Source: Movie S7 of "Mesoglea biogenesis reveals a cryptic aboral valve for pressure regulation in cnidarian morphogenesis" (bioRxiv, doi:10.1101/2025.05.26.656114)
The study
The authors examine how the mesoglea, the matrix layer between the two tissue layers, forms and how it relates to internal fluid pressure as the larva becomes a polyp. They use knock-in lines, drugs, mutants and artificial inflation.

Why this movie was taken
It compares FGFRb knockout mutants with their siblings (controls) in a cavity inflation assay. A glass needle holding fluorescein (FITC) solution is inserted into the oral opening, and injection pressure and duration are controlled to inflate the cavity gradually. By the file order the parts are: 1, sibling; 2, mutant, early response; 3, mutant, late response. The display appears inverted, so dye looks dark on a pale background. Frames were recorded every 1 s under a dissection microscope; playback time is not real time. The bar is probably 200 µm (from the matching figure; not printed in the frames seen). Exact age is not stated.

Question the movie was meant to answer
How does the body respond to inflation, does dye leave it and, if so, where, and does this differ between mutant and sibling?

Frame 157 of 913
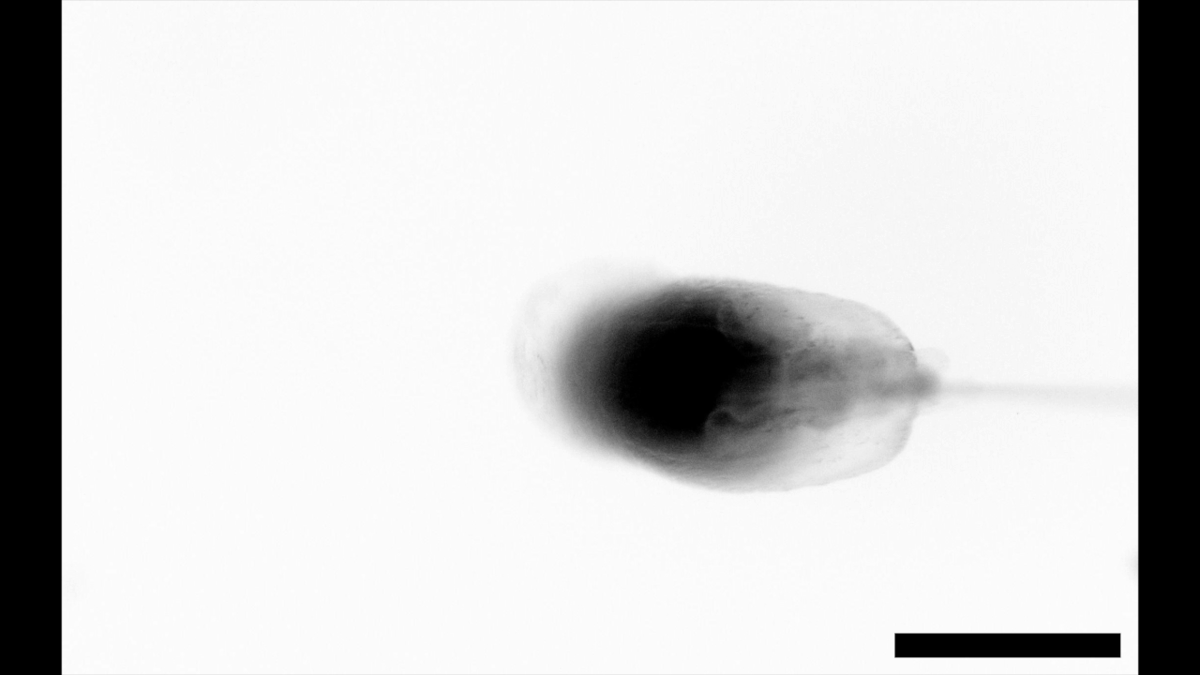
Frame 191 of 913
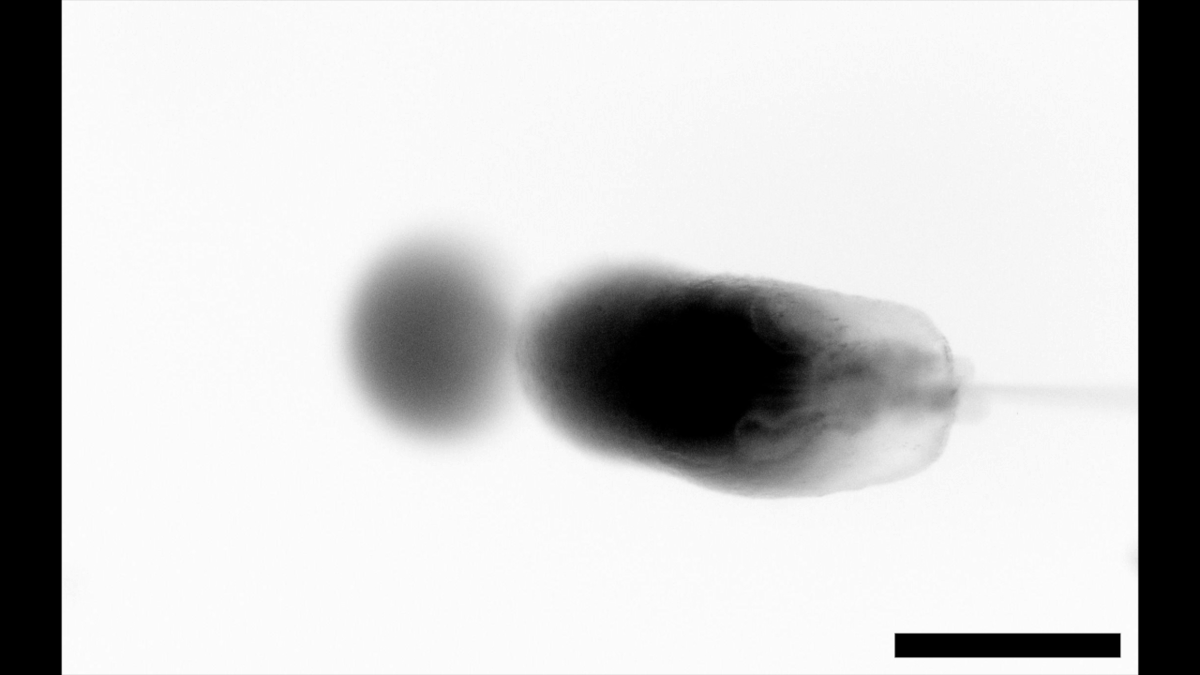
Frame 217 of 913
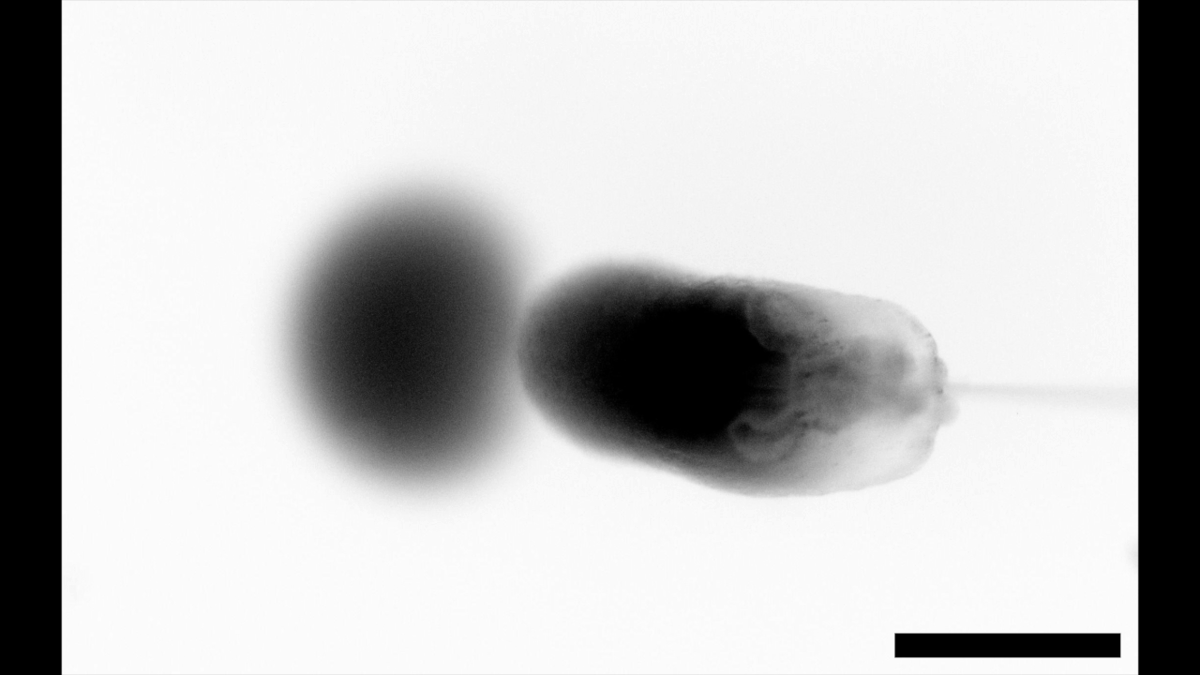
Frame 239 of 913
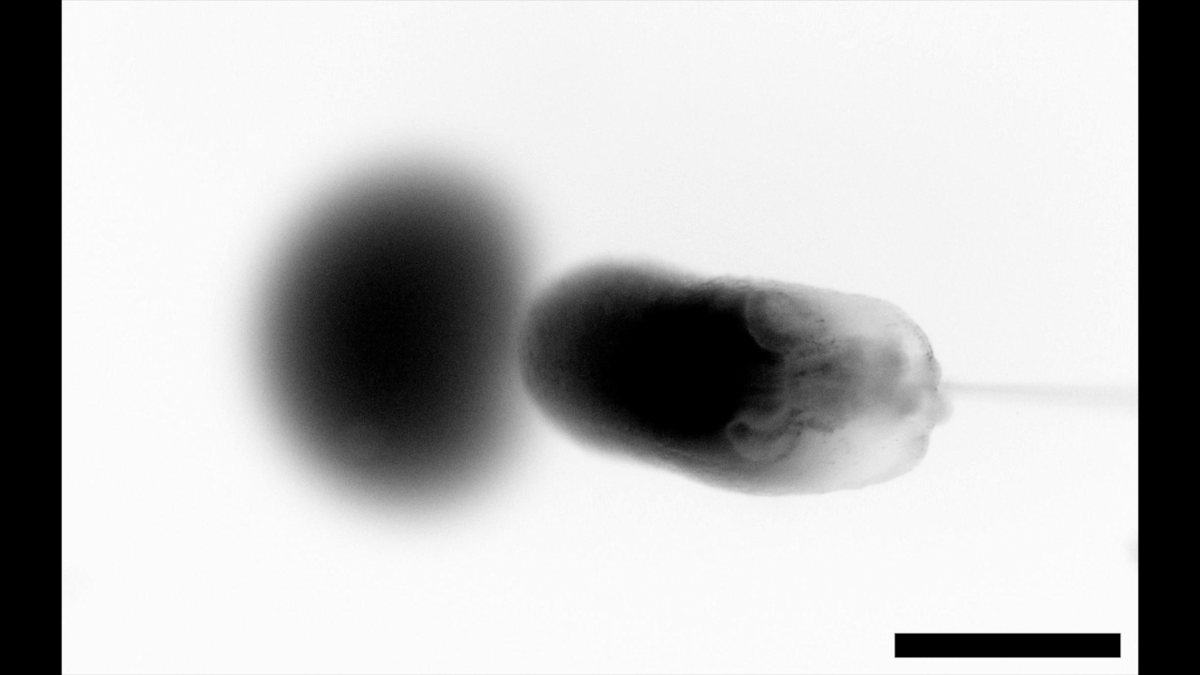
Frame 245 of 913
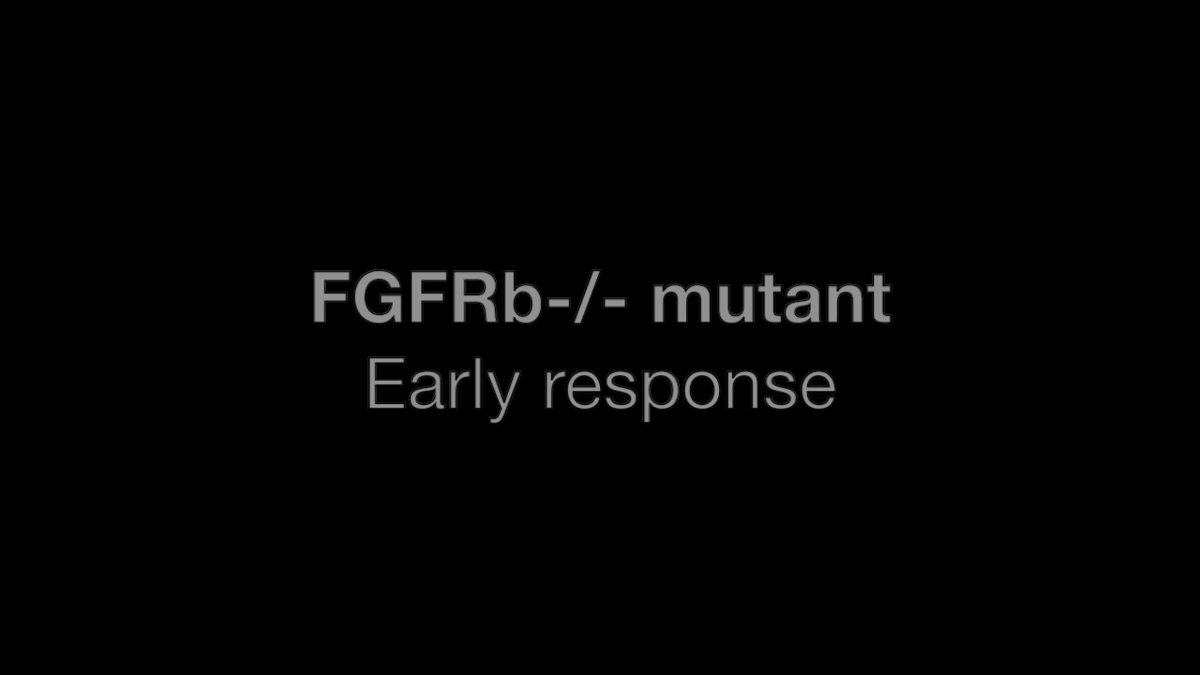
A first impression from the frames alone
The sibling vents cavity fluid abruptly and steadily from one aboral site while its body size holds. Seen: no dye lies outside at 177, a puff is present by about 179, and a large dense cloud forms at the pole through 239. The aboral tip hardly moves, the body stays full and only the oral end draws back slightly. Flanks and mouth show no comparable plume. Inference: a localised outlet opens at a threshold and then passes roughly the inflow, like a relief valve. A widening tear should cause a surge or collapse, but a small fixed tear would look the same. A pressure-limiting second opening would be notable in an animal usually described as a blind sac.

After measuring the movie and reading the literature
Inflated anemone polyp vents through its rear pole
When one sea anemone polyp was pumped full of dye through its mouth, the dye suddenly began to escape at the opposite end while the body stayed full; this is the aboral valve that the source paper announces in its title.

The decisive tests for a relief valve, a pressure record and close imaging of the pole during venting, cannot be run on these movies. The observation itself holds, and it is the source paper's headline result.

In 1 of 1 sibling, injection through the mouth raises a body-volume index about six-fold, from 2.25 to about 13.1, with no dye beyond the aboral tip up to frame 177. At 179 a puff appears at the tip and grows into a large cloud by 239. Cloud darkness rises by a near-constant 0.52-0.58 million units per recorded step, and the body index stays at 12.98-13.26. No mouth plume forms. The upper flank darkens diffusely, probably haze. In the mutant (1 of 1) the plume is oral, and its aboral box is unchanged.

Aboral release recurs in both other movies opened. In S6 it occurs in the primary polyp in 2 of 2 bouts and weakly, off the tip, in the late-transition animal, but not in the larva or early-transition animal. In S3, 2 of 2 uninjected animals shed debris there.

The reader's interpretation is partly supported. A preformed outlet is favoured, and the S6 polyp refills with almost no new dye outside before venting again, so a persistently open tear is unlikely. The second opening occurs at nearly the first width, 203-210 versus 208 px, with a body about 10% shorter. But holding size is not a general property. It failed in 2 of 2 S6 bouts: width fell from 208 to 195 px in the first and rose from 203 to 214, then fell to 192, in the second. Constant size in the sibling is most simply inflow matching outflow, and the clip ends while injection continues. Threshold pressure and muscle control are not seen here.

The preprint reports the venting, the valve reading and the blind-gut contrast. Fig. 5C appears to show this sibling and counts 7 of 9 siblings and 1 of 9 mutants, so the rule has exceptions on both sides. Fig. 4 shows ring, collagen gap, staged counts and rupture-healing scheme; Fig. 3 shows leakage without injection. The tear-or-valve question is also addressed there: the authors call it a physiological wound. The published version, PMC13089338, repeats this and extends it to adults. Recurring, resealing rupture is known in Hydra spheroids (PMC11925399).

What remains beyond print is minor: one polyp opening twice at similar width, with a time cut between.

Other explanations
1. Accidental small tear at a weak pole, about 14%. For: in S7 alone it looks the same, and the authors themselves describe an epidermal rupture and a physiological wound. Also, 2 of 9 siblings did not vent aborally, 1 of 9 mutants did, and the S6 late-transition plume lies off the tip. Against: same pole in both S6 bouts, apparent closure between them, uninjected S3 animals. Not fully exclusive of the favoured reading.
2. Needle or jet damage at the aboral wall, about 3%. For: dye first gathers near that end. Against: the needle stays at the mouth, the wall holds through about 24 recorded steps of filling, and 2 of 2 S3 animals shed material there without a needle.
3. Permanently open pore, about 2%. Against: no dye outside during filling; the authors report no persistent epidermal gap by electron microscopy.
4. Display or splice artefact, under 1%. Against: progressive growth over many frames and the same signature in S6.

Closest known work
Nearest: PMC13089338 (Sci Adv 2026, opened), the published version of the same study. Same assay, counts and interpretation; adds adult inflation and feeding movies. Nothing in the central finding is left as new; only the body-size trace and the two-bout comparison are not reported in the passages read.
PMC11925399 (Development 2025, opened): regenerating Hydra spheroids inflate, rupture repeatedly at actin foci and reseal, typically within about 10 min. Same: localised, recurring pressure-releasing rupture. Differs: regenerating Hydra, mainly future head, no needle, no aboral valve.
PMC8664257 (Hydra inflation-deflation; seen in search a check, not opened): a lead only.

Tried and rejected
Border-contaminated segmentation, redone. My earlier comparison of S6 opening widths, 220 versus 203 px, used two different thresholds and is withdrawn; one edge method gives 208 versus 203-210. Edge widths at 2077-2085 are unreliable (241, 208 px) because the nearly empty body has weak edges. My earlier statement that the outlet drains the body only after pumping stops is narrowed: in bout 1 width already falls while dye rises, and bout 2 drains much less within the clip. Cavity dye mass is unusable because of saturation. Searches for other cnidarian aboral pores returned nothing closer than the published version.

